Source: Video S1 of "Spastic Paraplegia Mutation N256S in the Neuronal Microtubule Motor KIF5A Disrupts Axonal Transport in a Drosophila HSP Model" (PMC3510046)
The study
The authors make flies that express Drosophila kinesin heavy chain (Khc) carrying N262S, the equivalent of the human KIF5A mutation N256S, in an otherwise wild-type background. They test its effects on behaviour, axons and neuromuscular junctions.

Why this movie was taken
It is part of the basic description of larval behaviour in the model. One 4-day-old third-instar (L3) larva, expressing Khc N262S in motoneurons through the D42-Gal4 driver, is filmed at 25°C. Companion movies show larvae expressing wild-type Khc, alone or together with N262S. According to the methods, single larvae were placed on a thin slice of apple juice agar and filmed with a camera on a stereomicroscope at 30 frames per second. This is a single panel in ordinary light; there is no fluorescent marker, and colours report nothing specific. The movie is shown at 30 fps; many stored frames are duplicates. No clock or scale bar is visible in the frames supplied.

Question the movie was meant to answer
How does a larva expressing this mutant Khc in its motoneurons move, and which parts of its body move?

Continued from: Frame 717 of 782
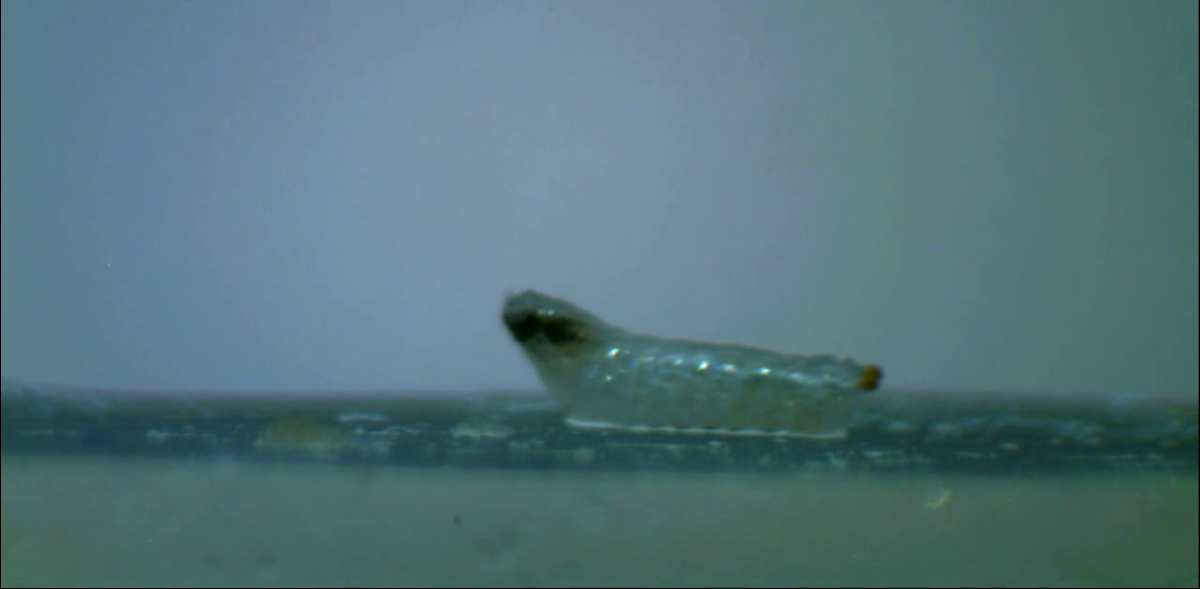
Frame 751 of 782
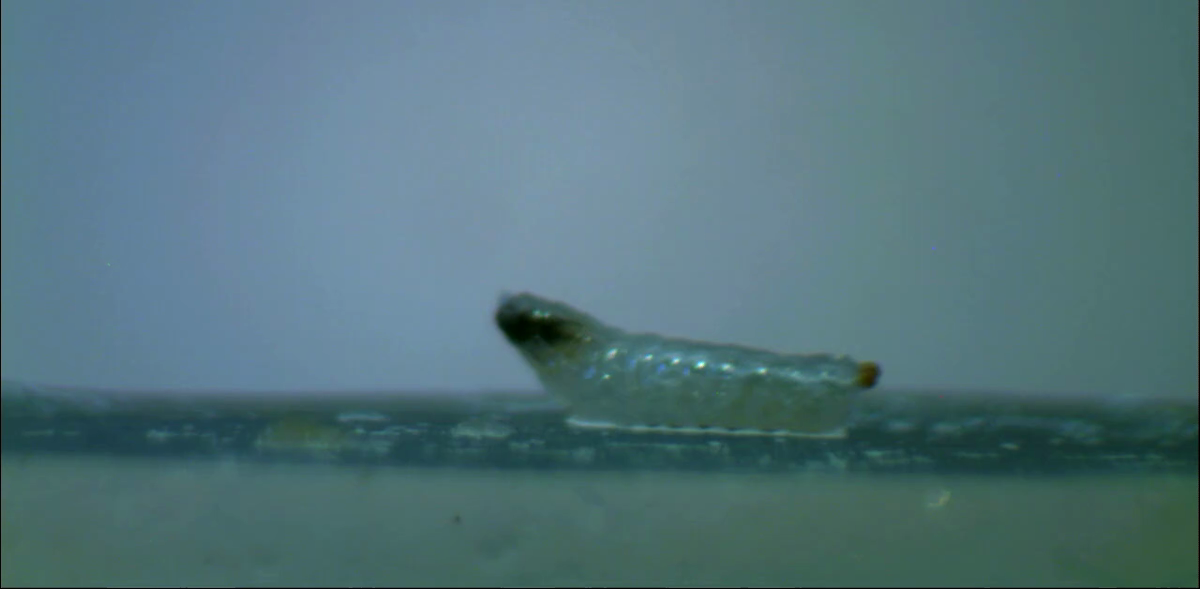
The larva's abdomen now moves as well as its head: the tail lifts and comes forward, and the mid-abdomen slides toward the head along the agar. The head tip is pushed back out within about half a second, and the posterior spiracles meanwhile rise and advance, each by nearly 1% of body length, the fastest tail rise so far. The denticle belts in the middle of the abdomen shift forward first and those nearer the thorax follow about half a second later, by up to about 2% of body length. The spacing between them narrows briefly and then recovers. At the end the whole head is lower and its tip is being drawn in again.

This order, from the mid-abdomen forward, is that of a forward crawling wave, though very small and slow. Weak contraction of abdominal muscles passing forward is one explanation. Recoil of the belly that had earlier been pushed rearward, or fluid moving into the extending head, is another. The thoracic surface looks more finely wrinkled, but image quality changes at that moment, so this is weak evidence of muscle shortening. The rear belts and both ends of the ventral contact stay anchored, so no stride results after twenty-five seconds. The abdomen is therefore not wholly inactive, although it produces no useful propulsion.

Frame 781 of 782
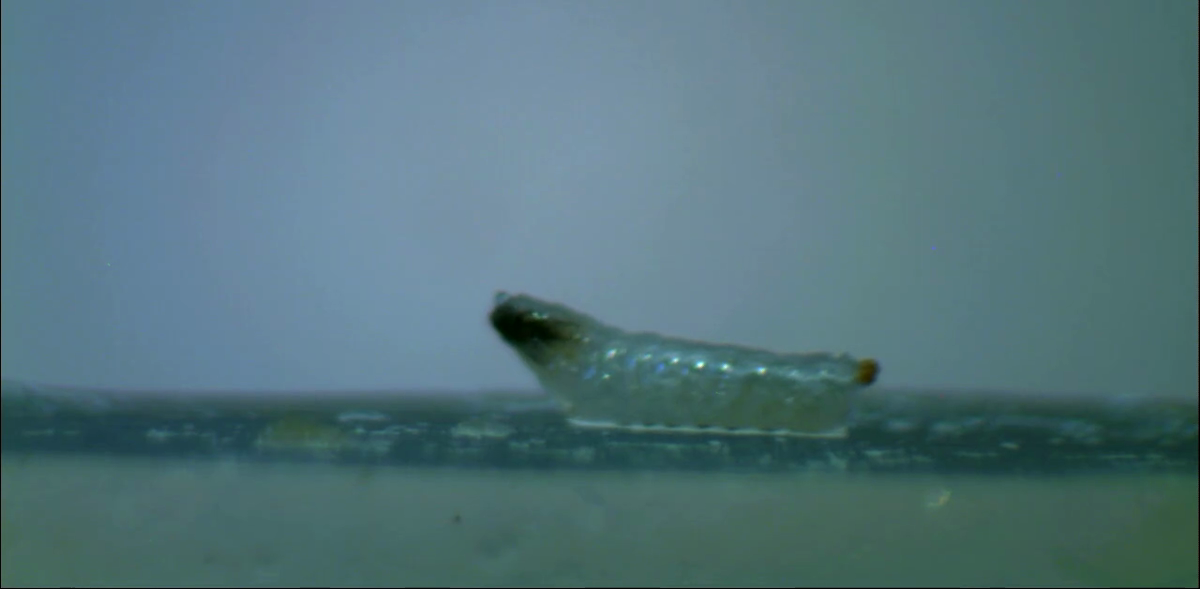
The larva extends its head tip once more, forward and at a lower angle than before, while its tail goes on rising. The tip advances mainly over the first half second and then nearly stops. Head retractors have probably relaxed again while body pressure pushes the tip out, and the lower head suggests that dorsal thoracic tension has eased a little. The forward shift of the belly continues into its foremost belts, while those of the mid-abdomen have almost stopped, so the displacement has spread toward the thorax. It looks like a weak forward wave, but passive recoil or fluid shift could also produce it.

The posterior spiracles rise by nearly another 1% of body length, at about the same pace as in the last interval and too slowly for a tail flip. Both ends of the ventral contact stay anchored. Across about 26 seconds this larva holds its front end up, pulls its head in repeatedly and shifts its abdomen slightly backward and then forward, yet never takes a stride. That fits posterior motor weakness from impaired kinesin-1 transport along the longest axons. However, one larva without axon or synapse labels cannot separate weak neuromuscular output from crawling circuits that are silent or only weakly active.

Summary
A larva crawls when ventral nerve cord circuits drive tail-to-head waves of segmental muscle contraction. Motoneurons to the posterior segments have the longest axons, so their terminals should suffer most if N262S Khc impairs transport by the shared kinesin-1 motor. This larva never took a stride in 26 seconds, but it was not motionless. It began with its front end off the agar and bent it slowly upward, with a distinct step from about 5.5 to 7 seconds, after which the rise almost stopped. During that step the mid-abdominal belly slid rearward by about 3% of body length and the tail dipped by nearly 2%. The tail then climbed until about 18 seconds, first regaining and then passing its earlier height, while the rear edge of the ventral contact spread backward. From about 10 seconds the head tip retracted and re-extended about nine times, one to three seconds apart. In the last two seconds the tail rose again, the belly shifted forward by 2 to 3%, first in mid-abdomen and then nearer the thorax, and the head was lowered and extended. Head-segment muscles therefore probably contract phasically, while the abdomen makes only small, slow movements without propulsion.

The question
The movie largely answers how this larva moves. It does not crawl: both ends of its ventral contact stay nearly in place, apart from slight spreading, and the head and thorax do most of the moving. Frames 1, 145 and 209 show the front end rising, frames 455, 669 and 717 the deepest head pulls, and frames 161 to 217 and 717 to 781 the two small abdominal shifts. The tail ends about 5% of body length above its starting height, without a flip. In the companion movies, the larva expressing wild-type Khc crawls about its own length in five to six seconds with its head on the agar. The one expressing both proteins crawls while throwing its tail up far higher, and it also rears its head, so head lifting does not in itself mean paralysis. The arrest fits posterior weakness. However, one undisturbed larva cannot show whether posterior synapses fail, crawling circuits are silent or the animal is pausing.

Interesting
First, the two abdominal shifts have an order. The rearward one spreads from mid-abdomen to the tail over many seconds, and the later forward one spreads from mid-abdomen toward the thorax within about a second. They may be crippled backward and forward waves, or passive fluid shift and recoil. I am confident of the shifts, not of the cause. Imaging calcium in the segmental muscles, with controls, would separate them.

Second, clear head pulls begin only once the rearing step is over, and continue while the abdomen is almost still. Feeding-related head movements are driven from the suboesophageal zone (PMC4529123), over short nerves, so they could persist when cord-driven output fails. This is likely but untested. Recording head and segmental nerves together would test it.

Third, the legends of the companion movies report strongly reduced mitochondrial flux in larvae expressing N262S with or without added wild-type Khc, yet the crawling speed of those expressing both is said to be like that of controls. Reduced mitochondrial traffic alone may therefore not explain the arrest seen here; other cargoes or the dose of mutant protein could matter. This is a guess. Comparing several cargoes and synaptic output in posterior segments across the genotypes would test it.

